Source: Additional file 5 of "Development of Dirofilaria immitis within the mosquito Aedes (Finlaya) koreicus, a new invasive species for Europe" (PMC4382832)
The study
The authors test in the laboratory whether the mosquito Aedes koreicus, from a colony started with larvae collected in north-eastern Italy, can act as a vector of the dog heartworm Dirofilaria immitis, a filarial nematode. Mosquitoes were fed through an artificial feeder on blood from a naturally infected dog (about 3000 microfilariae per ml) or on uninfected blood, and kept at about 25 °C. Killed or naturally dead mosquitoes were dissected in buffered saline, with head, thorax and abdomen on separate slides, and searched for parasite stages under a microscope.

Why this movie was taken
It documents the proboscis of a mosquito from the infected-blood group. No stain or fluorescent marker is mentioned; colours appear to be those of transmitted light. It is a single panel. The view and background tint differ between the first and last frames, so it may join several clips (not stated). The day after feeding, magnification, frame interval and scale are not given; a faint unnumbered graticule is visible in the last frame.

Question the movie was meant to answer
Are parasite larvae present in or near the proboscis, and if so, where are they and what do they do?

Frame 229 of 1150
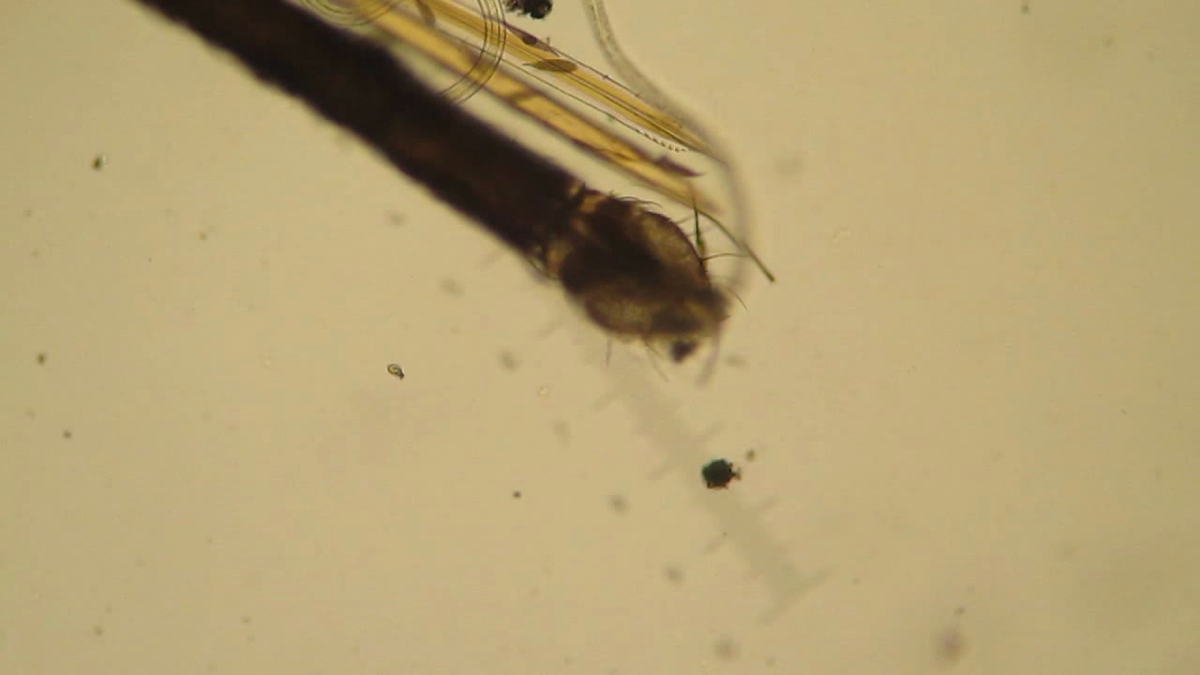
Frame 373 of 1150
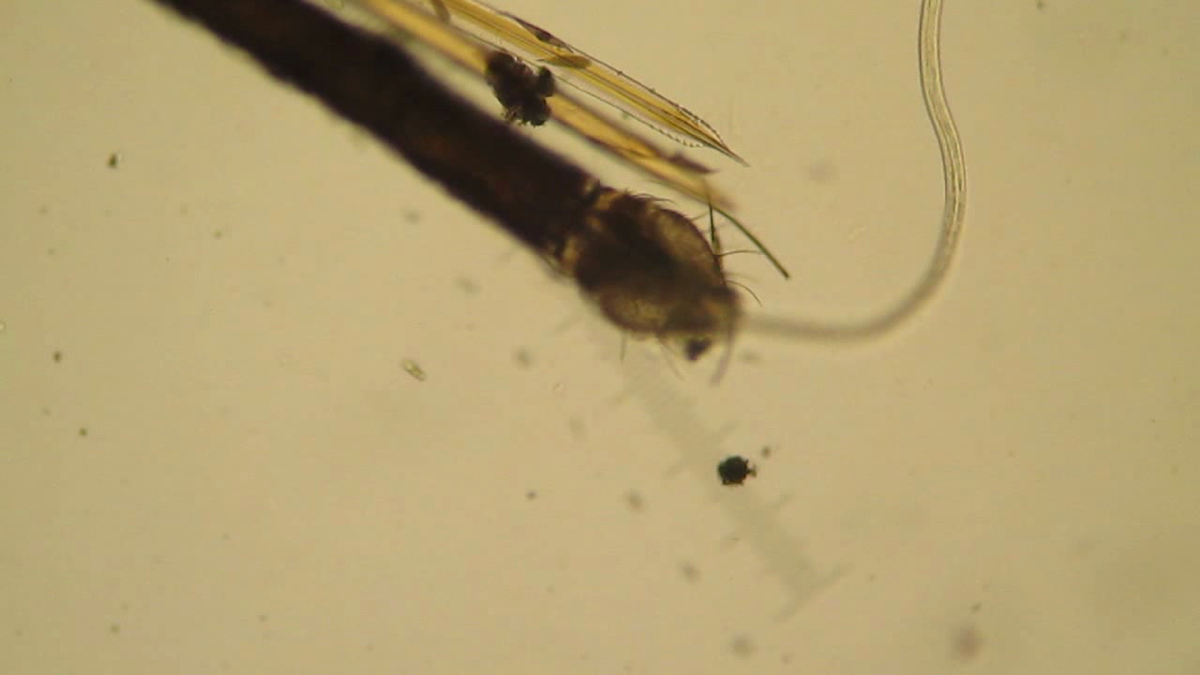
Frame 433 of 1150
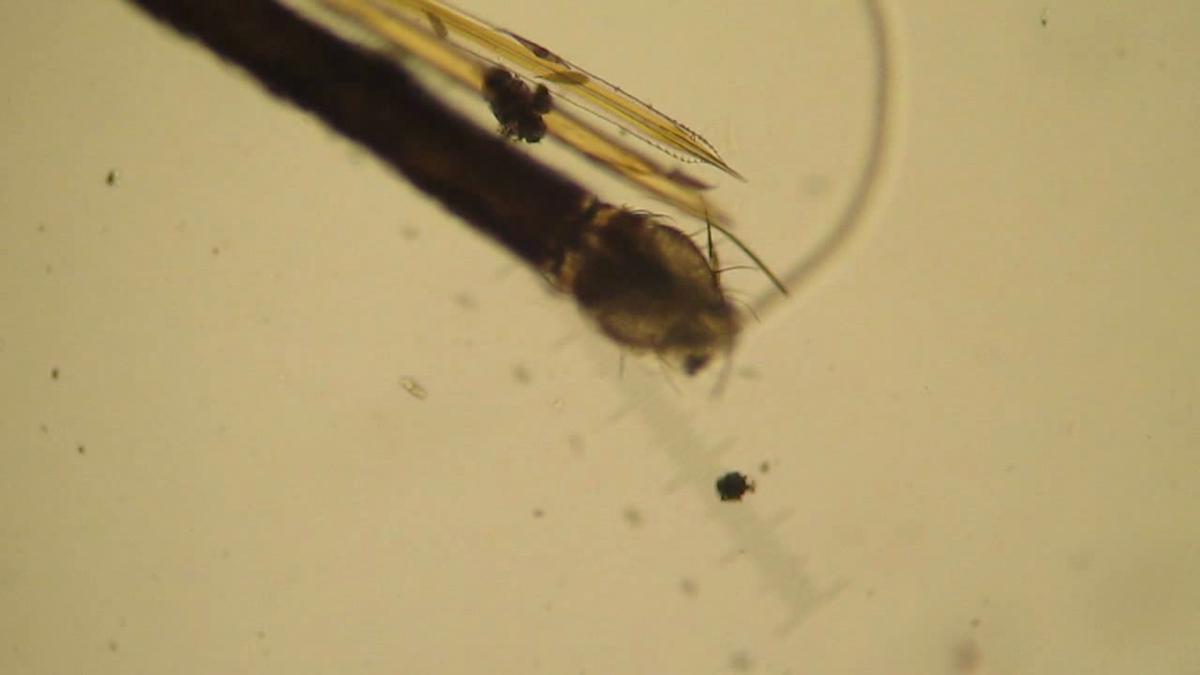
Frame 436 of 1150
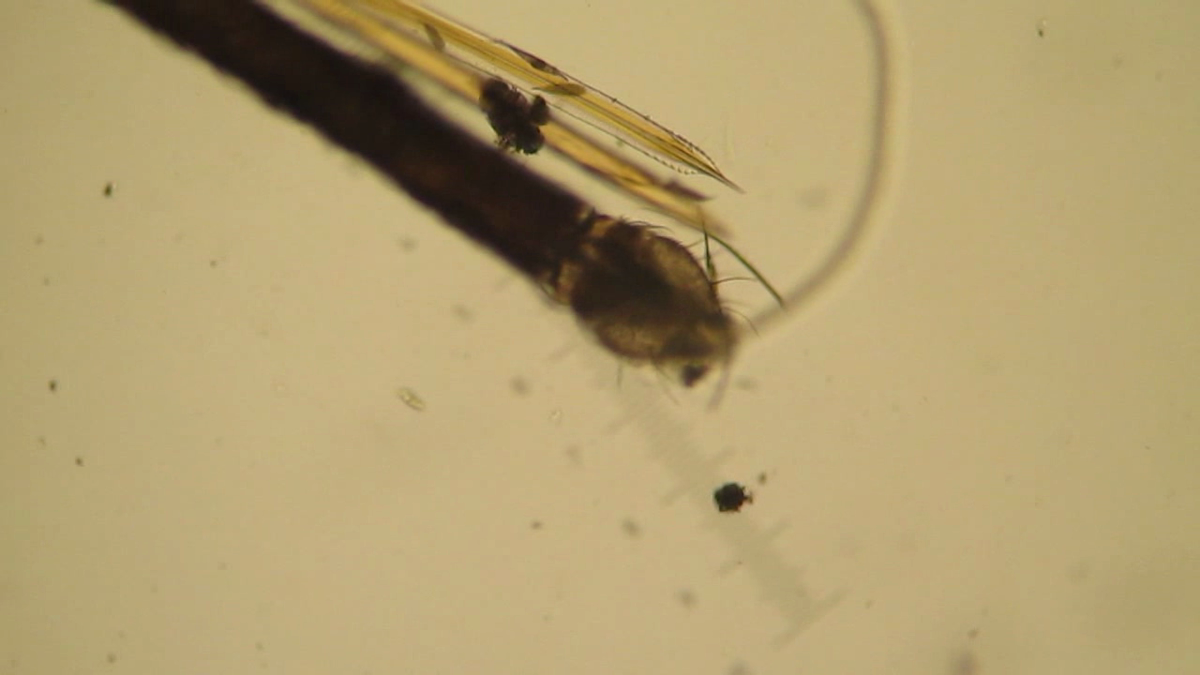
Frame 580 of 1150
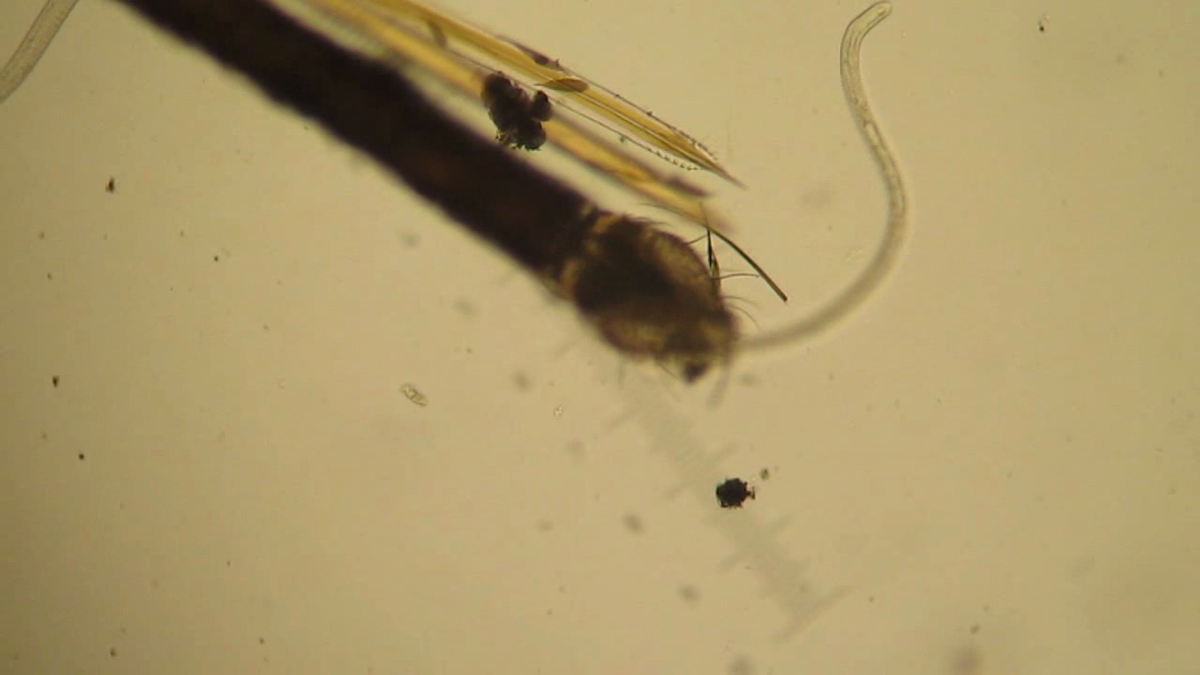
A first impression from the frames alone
Larva is held at one point of the labellar apex with roughly two fifths of its body still hidden, then releases quickly. From about 229 to 880 the exposed body sweeps through almost every direction, yet its base stays at the same labellar point. Laid flat, about three labellar lengths are outside; the freed worm measures nearly five. About two labellar lengths were therefore probably still inside the lobes or labium, with no clear net progress. After the recording gap, exposure reads above four and the worm is off by 953. This looks like a long stall followed by fast completion, not steady crawling. A narrow opening may grip the body until the thinner rear part reaches it, or the exposed part may only be able to pull effectively once most of the worm is out. Surface adhesion and activity during the gap remain possible.

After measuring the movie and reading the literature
Heartworm larva may slip back while leaving proboscis
In one filmed case, a heartworm larva hanging from the tip of a dissected mosquito's proboscis did not stay stalled at one length: the part in view shortened and lengthened again, probably partly by sliding back inside and partly by tilting, before a larva came free.

Infective heartworm larvae leave a mosquito through the tip of its proboscis. The paper reports this in three Aedes koreicus and shows a still, without saying how the exit proceeds. The first reader saw a larva held at one point with a constant length exposed, then a sudden release. I can test this in one larva only; the other two movies opened show no exit.

What cannot be tested comes first. The hidden part is not visible, there is no focal stack and the aperture is unknown. So a change in projected length can always be partly tilt.

The fixed exit zone is seen. In 18 of 18 registered frames the body leaves the same small area of the labellar apex while the exposed part sweeps round. The freed worm measures about 870 px, but 471 to 607 px shows in the two best frames before the edit. If it is the same worm, 30 to 46% was out of view, most simply inside the labella and labium; that is inference.

A constant exposed length is not seen. Before about frame 575 the tip is out of frame or over the palps, so the reader's three labellar lengths was only a minimum. At 377-401, 7 of 7 sampled frames already show 510-561 px before the worm leaves the frame, against 448 px for the whole exposed worm at 581 by the same method; hand traces give at least 564 and 471 px. The length in view then drops to 182 px at 723 and returns to 607 px at 877.

Several measurements speak against reading all this as sliding. The distance from tip to a bright spot also shrinks, by 13%, though spot to labella shrinks by 25%. Blur near the labella grows as the length falls, and with a low assumed aperture, worst-case tilt could cancel the deep dip in two of three frames and even the earlier fall. The worm is end-on at its bend at 757-829. I put a true slide back at 0.6 overall, and the novel case, which also needs the same worm throughout, at 0.4.

The release is real. After an edit at 883 that hides an unknown time, exposure goes from 733 px (921) to 846 px (937), and the tail comes off between 947 and 951. With a second larva nearby, identity across the edit is unproven.

A tight opening that grips until the thin rear arrives has no direct support. The nearest paper counts emerged larvae and notes some remain in dissected heads, with no time course in the passages read. This is a modest detail of a known event, in a dissected head in saline.

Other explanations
1. Foreshortening only, constant exposed length (0.35): FOR, tip and base at different focus, blur rising as length falls, tip-to-spot shrinks 13%, end-on bends, worst-case bounds overlap. AGAINST, 7 of 7 frames at 377-401 are longer out of frame than the whole exposed worm at 581, and blur at 581 is small.
2. Static grip at a narrow opening (0.15; needs near-constant exposed length, so overlaps with rival 1): FOR, fixed exit zone. AGAINST, length not constant in projection; width at the opening not measurable because the base is always blurred.
3. Surface adhesion (0.08): FOR, exit zone shifts 30-40 px and the opening is not resolved. AGAINST, about 260-400 px of an 868 px worm would have to hide behind labella and labium with nothing seen outside, and the rest is later drawn from the same place.
4. Different larvae before and after the edit at 883 (0.15): FOR, a second larva is at upper left from at least 559 and the bright spot was not followed across the edit. AGAINST, same exit zone. The hidden fraction uses the freed worm's length, so it depends on this; mean L3 length in the head is 932 um, which cannot be used as a check without a scale.
5. Preparation effect (likely, not exclusive): dissected head in saline, no host, no feeding.

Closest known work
PMC7789620 (opened), nearest: assay of D. immitis and B. malayi L3 emerging from Aedes aegypti. Same: L3 leave mainly by the labellum (also the labial sheath), and some L3 stay in the proboscis of dissected heads after two emergence assays. Differs: counts of emerged larvae; no length-against-time of one exit and no slipping back in the passages read. PMC5319011 (opened): D. immitis and D. repens in Ae. japonicus; larvae located in the proboscis, no exit kinetics in the passages read. Left as new: one larva's exposed length over frames, with a possible slide back. Other hits (PMC2752998, PMC2413423, PMC2821903 and others) not opened. Older exit studies outside the open collection could not be searched.

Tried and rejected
First automatic tracing failed where the worm is in focus or crosses the labella (861 gave 666 px); replaced by hand splines checked by overlay (some run along one edge, not the midline). A second automatic trace was used only in open water, 361-643; it reads about 5-25 px shorter than the hand traces. Its minima vary with pose (359-561 px) because the tip is out of frame, so the low values at 413-573 are not evidence of shortening. Lengths at 757-821 not interpreted: worm end-on. Loops at upper left in 229-341 could be the same or a second worm. Body width at the opening not measured. Depth from blur rests on an assumed aperture. No rates per second: frame interval unknown.

